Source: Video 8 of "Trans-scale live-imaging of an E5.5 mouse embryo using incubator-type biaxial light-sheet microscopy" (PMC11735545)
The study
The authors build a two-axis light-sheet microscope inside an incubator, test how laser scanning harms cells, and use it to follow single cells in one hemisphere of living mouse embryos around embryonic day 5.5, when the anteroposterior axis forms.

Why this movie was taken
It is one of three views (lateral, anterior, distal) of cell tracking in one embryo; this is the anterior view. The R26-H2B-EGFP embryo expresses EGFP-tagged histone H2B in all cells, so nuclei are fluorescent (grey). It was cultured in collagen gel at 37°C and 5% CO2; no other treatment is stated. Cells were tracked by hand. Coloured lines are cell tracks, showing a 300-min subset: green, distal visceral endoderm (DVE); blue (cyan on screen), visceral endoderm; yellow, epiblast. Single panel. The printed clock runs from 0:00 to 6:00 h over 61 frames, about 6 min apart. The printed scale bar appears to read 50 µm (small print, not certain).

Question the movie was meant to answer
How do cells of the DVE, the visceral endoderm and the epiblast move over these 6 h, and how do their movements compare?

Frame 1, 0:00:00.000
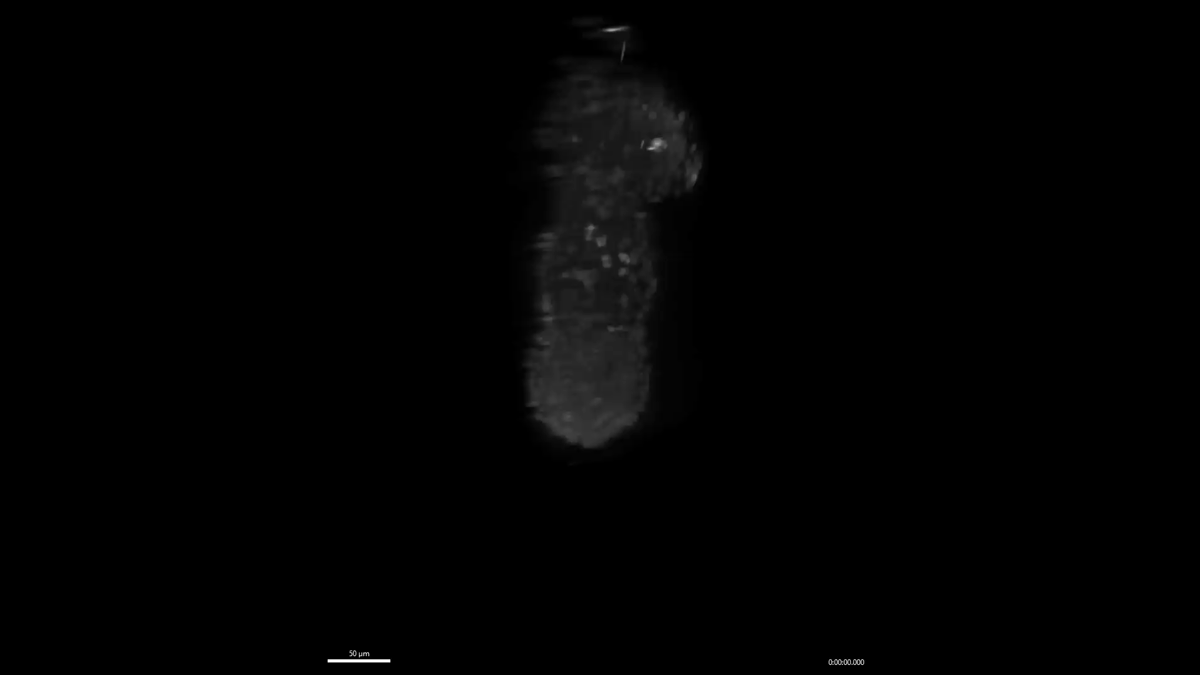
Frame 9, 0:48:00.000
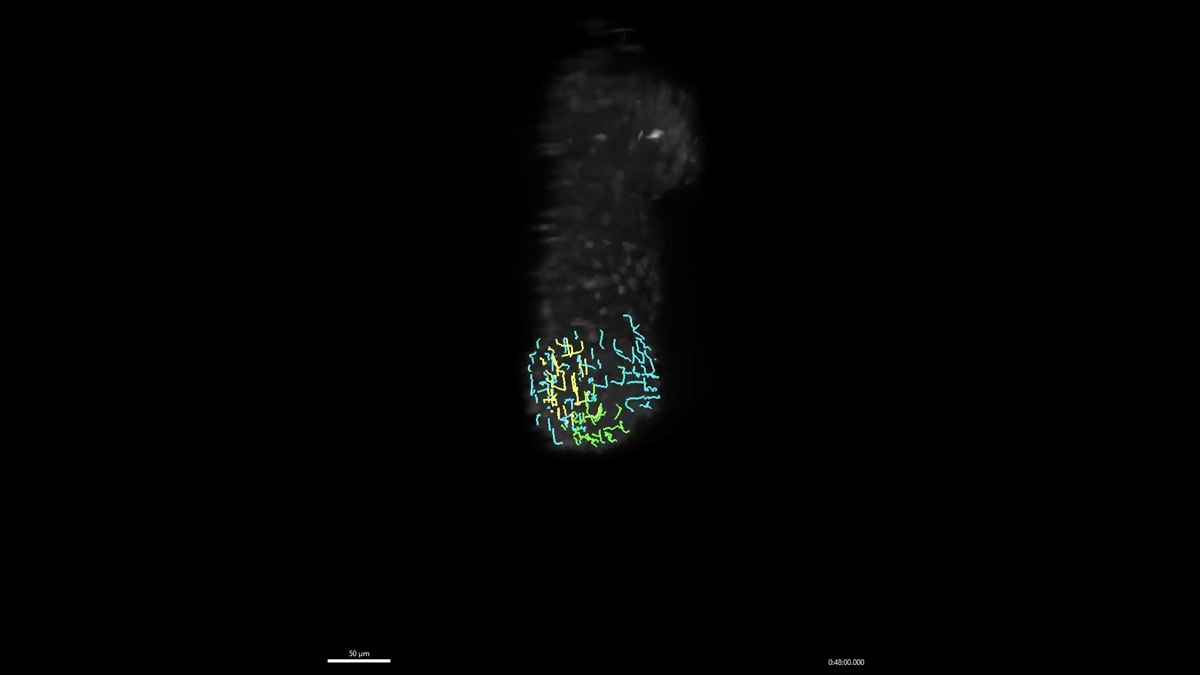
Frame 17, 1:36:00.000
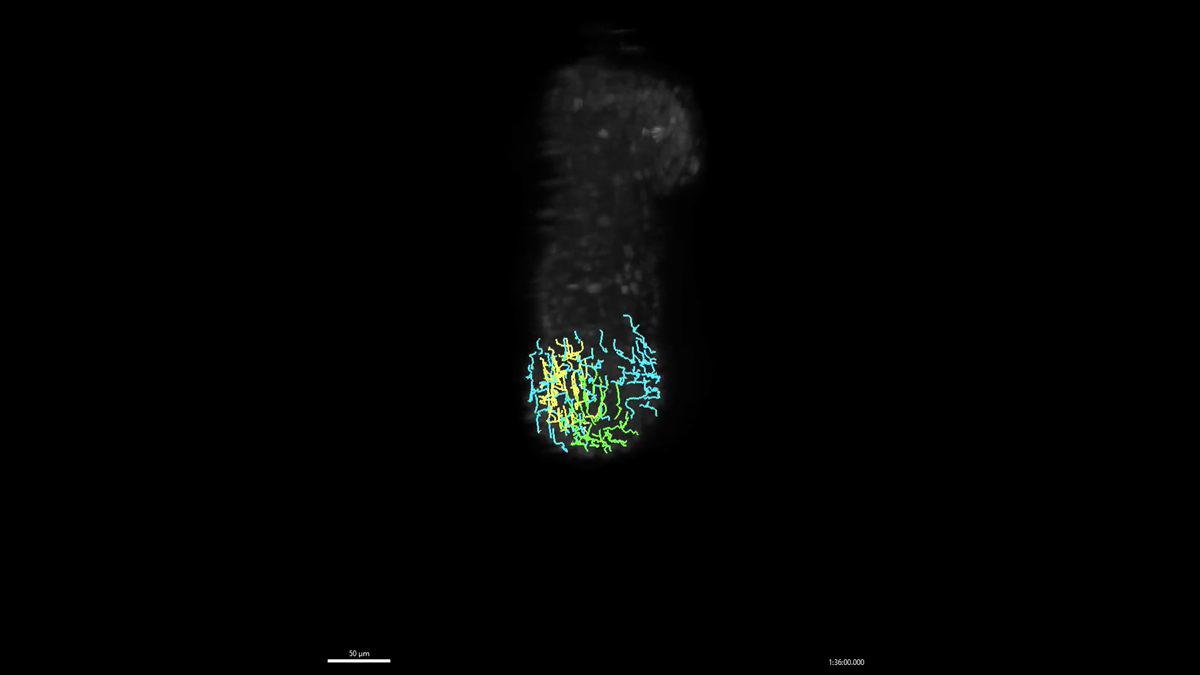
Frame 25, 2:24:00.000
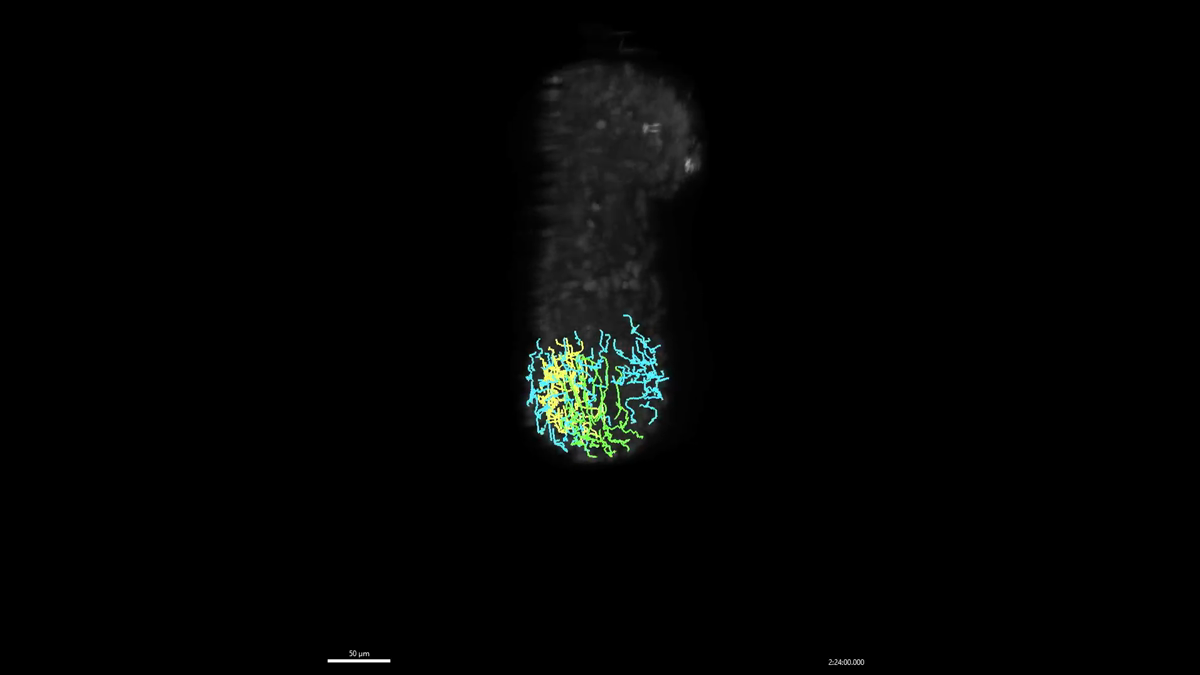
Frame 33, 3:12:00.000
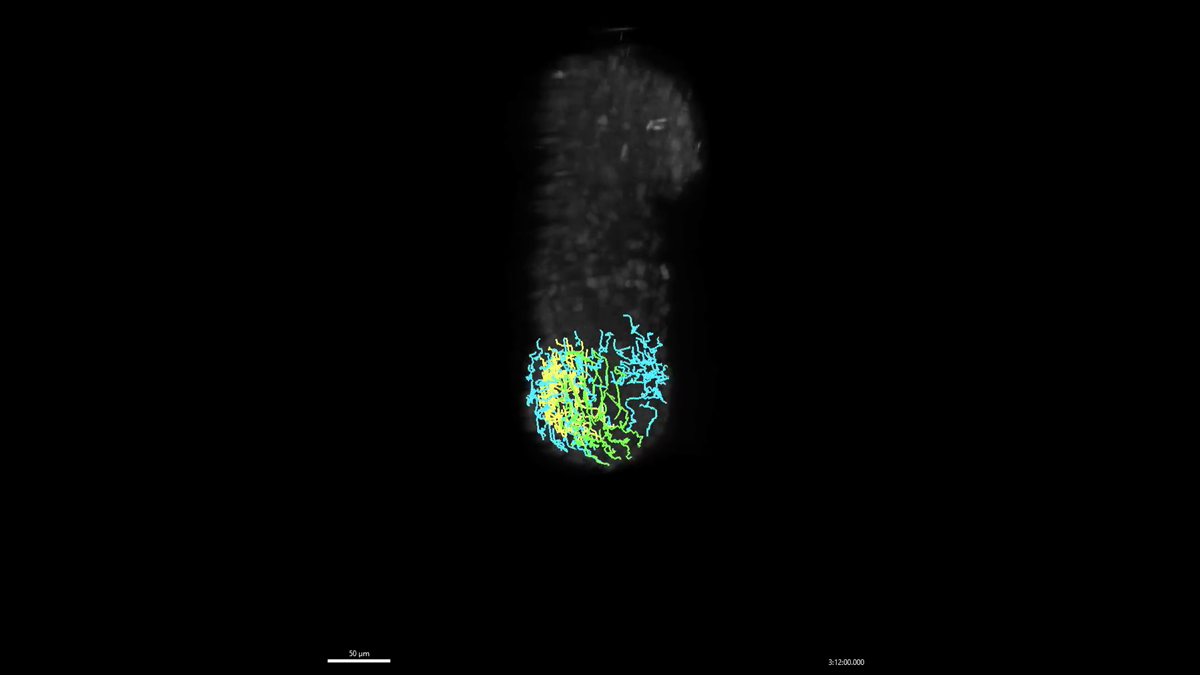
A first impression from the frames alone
Extraembryonic nuclei shift distally then proximally, so the DVE front may stop in the tissue frame by about 2:24. By eye, a recognisable bright nuclear patch in the extraembryonic region moves roughly 9 µm distally from 0:00 to about 1:36-2:00, then returns most of that way proximally by about 3:12 and stays level. The DVE tracks are not visibly corrected for this. The early climb would then be underestimated, because the front rose while its surroundings moved down. The last roughly 5 µm of front advance (2:24-3:12) is about the size of the proximal return. Relative to local tissue, the front may therefore stop sharply near 2:24 instead of slowing gradually until 4:00. This changes which mechanism fits: abrupt contact with a barrier, versus a gradual loss of motility. My distances are eye estimates, and the patch may not be the same cells throughout.

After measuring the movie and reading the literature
Tissue shifts beneath a migrating endoderm front
In this one mouse embryo, tissue above the migrating endoderm slides about 9 µm toward the tip for two hours and partly slides back, so cell tracks are distorted, but this does not show that the migrating front stops abruptly at 2:24.

The first reader suspected that tissue above the migrating distal visceral endoderm moves, hiding an abrupt stop of the front at about 2:24. The movement is real. The abrupt stop at 2:24 is not established.

The limits come first. The needed test, 3D tracking with local tissue motion subtracted, cannot be made from rendered movies. Automatic following of the leading cells failed, so their timing rests on three hand-linked tracks.

Following the bright extraembryonic nuclei gives a distal shift of about 9 µm, a plateau from 1:24 to 2:06, and then a return that is 62% complete by 3:12 and 88% by 3:42. The method recovered a known excursion exactly. The two ends of the embryo move apart during this time, so drift cannot explain it. In the raw two-view movie of the same embryo, 32 of 32 overlapping patches move distally, but only 21 of 32 return substantially by 3:42, with fewer in the right view. Of six edge visceral endoderm tracks, all first move distally; three clearly reverse, one partly, two do not. The shift is therefore general and the return regional. Rolling of the embryo could contribute. One other E5.5 embryo, laser-damaged, shows a similar transient; the E6.5 embryo does not. A transient after mounting is the most likely cause, but the cause is untested.

The three leaders differ. One surges from 2:00 to 2:42, about 22 µm, then halts sharply. One slows gradually from 2:06 to 2:48. One halts near 2:24, with a gap that hides how sharply. The front as a whole slows between 2:06 and 3:00 and is then flat. For the first leader, subtracting the patch adds only about 2 µm to the early climb and leaves about 6 µm of advance after 2:24. Compared with one neighbouring cell ahead, about half its last advance is shared. That is a single pair in projection.

The source paper, including Figs 4, 5 and S4-S7, does not describe the slow shift. It reports brief contractions in this embryo, and many patches turn near the first one, but others turn well before or after.

An abrupt stop at the border, with endoderm ahead moving along and then being squashed, was published in 2011. A drift- and growth-corrected surge and deceleration was published in 2024. What is left is a caution from one embryo: the tissue used as a wall moves, unevenly, by an amount comparable with the last steps of the migration. Barrier versus loss of motility remains open.

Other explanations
1. Rigid stage drift: rejected as main cause; middle and ends move differently.
2. Rolling or bending seen in projection: about 20%. For: return differs by region and view (14 of 16 patches left, 7 of 16 right). Against: the distal phase is in 32 of 32 patches in two views and in V7.
3. The paper's hiccup contractions cause the return: about 15%. For: many patches peak at frame 22, next to the paper's 2:06-2:12 event, which matches the large difference between frames 21 and 22. Against: several patches peak at frames 9-20 and others at 25-30; a hiccup falls within one interval, the return takes over an hour.
4. DVE and VE push the boundary tissue proximally: about 5-10%. For: one VE cell reverses as leader A surges. Against: return continues after the halt, and 2 of 6 edge VE tracks show no reversal.
5. Gradual slowing of the front: partly right. Leader B slows gradually, and the green percentile slows from 2:06 to 3:00. Slowing as late as 4:00 is not supported.

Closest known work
Nearest: PMC3042994 (opened). Same: AVE cells stop abruptly at the epiblast-ExE border; Epi-VE cells ahead move proximally with them and are then squashed and displaced laterally; ExE-VE is relatively static. Different: no hour-scale down-and-back shift of the extraembryonic region in the passages read.
PMC11511681 (opened): removes drift and growth by rigid and scaling registration, then finds AVE cells surge and decelerate near the boundary. Different: that would not remove a regional non-rigid shift (inference).
PMC3274502 (opened): repeats the abrupt stop, then lateral movement, and static ExE-VE.
PMC11735545 (source, opened): brief contractions, not this shift.
Search hits not opened: PMC4216468, PMC6553843, PMC2914637, PMC12548847.
Left as new: only the measured, regional down-and-back shift in one undamaged embryo and its size relative to the DVE tracks.

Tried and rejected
Automatic linking of six DVE leaders from new track pixels: lost them, two by frame 15, because tracks overlap; hand linking of three used instead. Bands at y 300-390 in the main movie and the two lower V7 bands locked to burned-in tracks. Tip threshold: one outlier frame (575 px, frame 32). Uniform stretching predicts almost no shift of the patch at 1:36, against about 9 µm measured (my calculation). Top-most green pixel: contaminated by overlapping colours. New-pixel tracking cannot see cells retracing old paths.

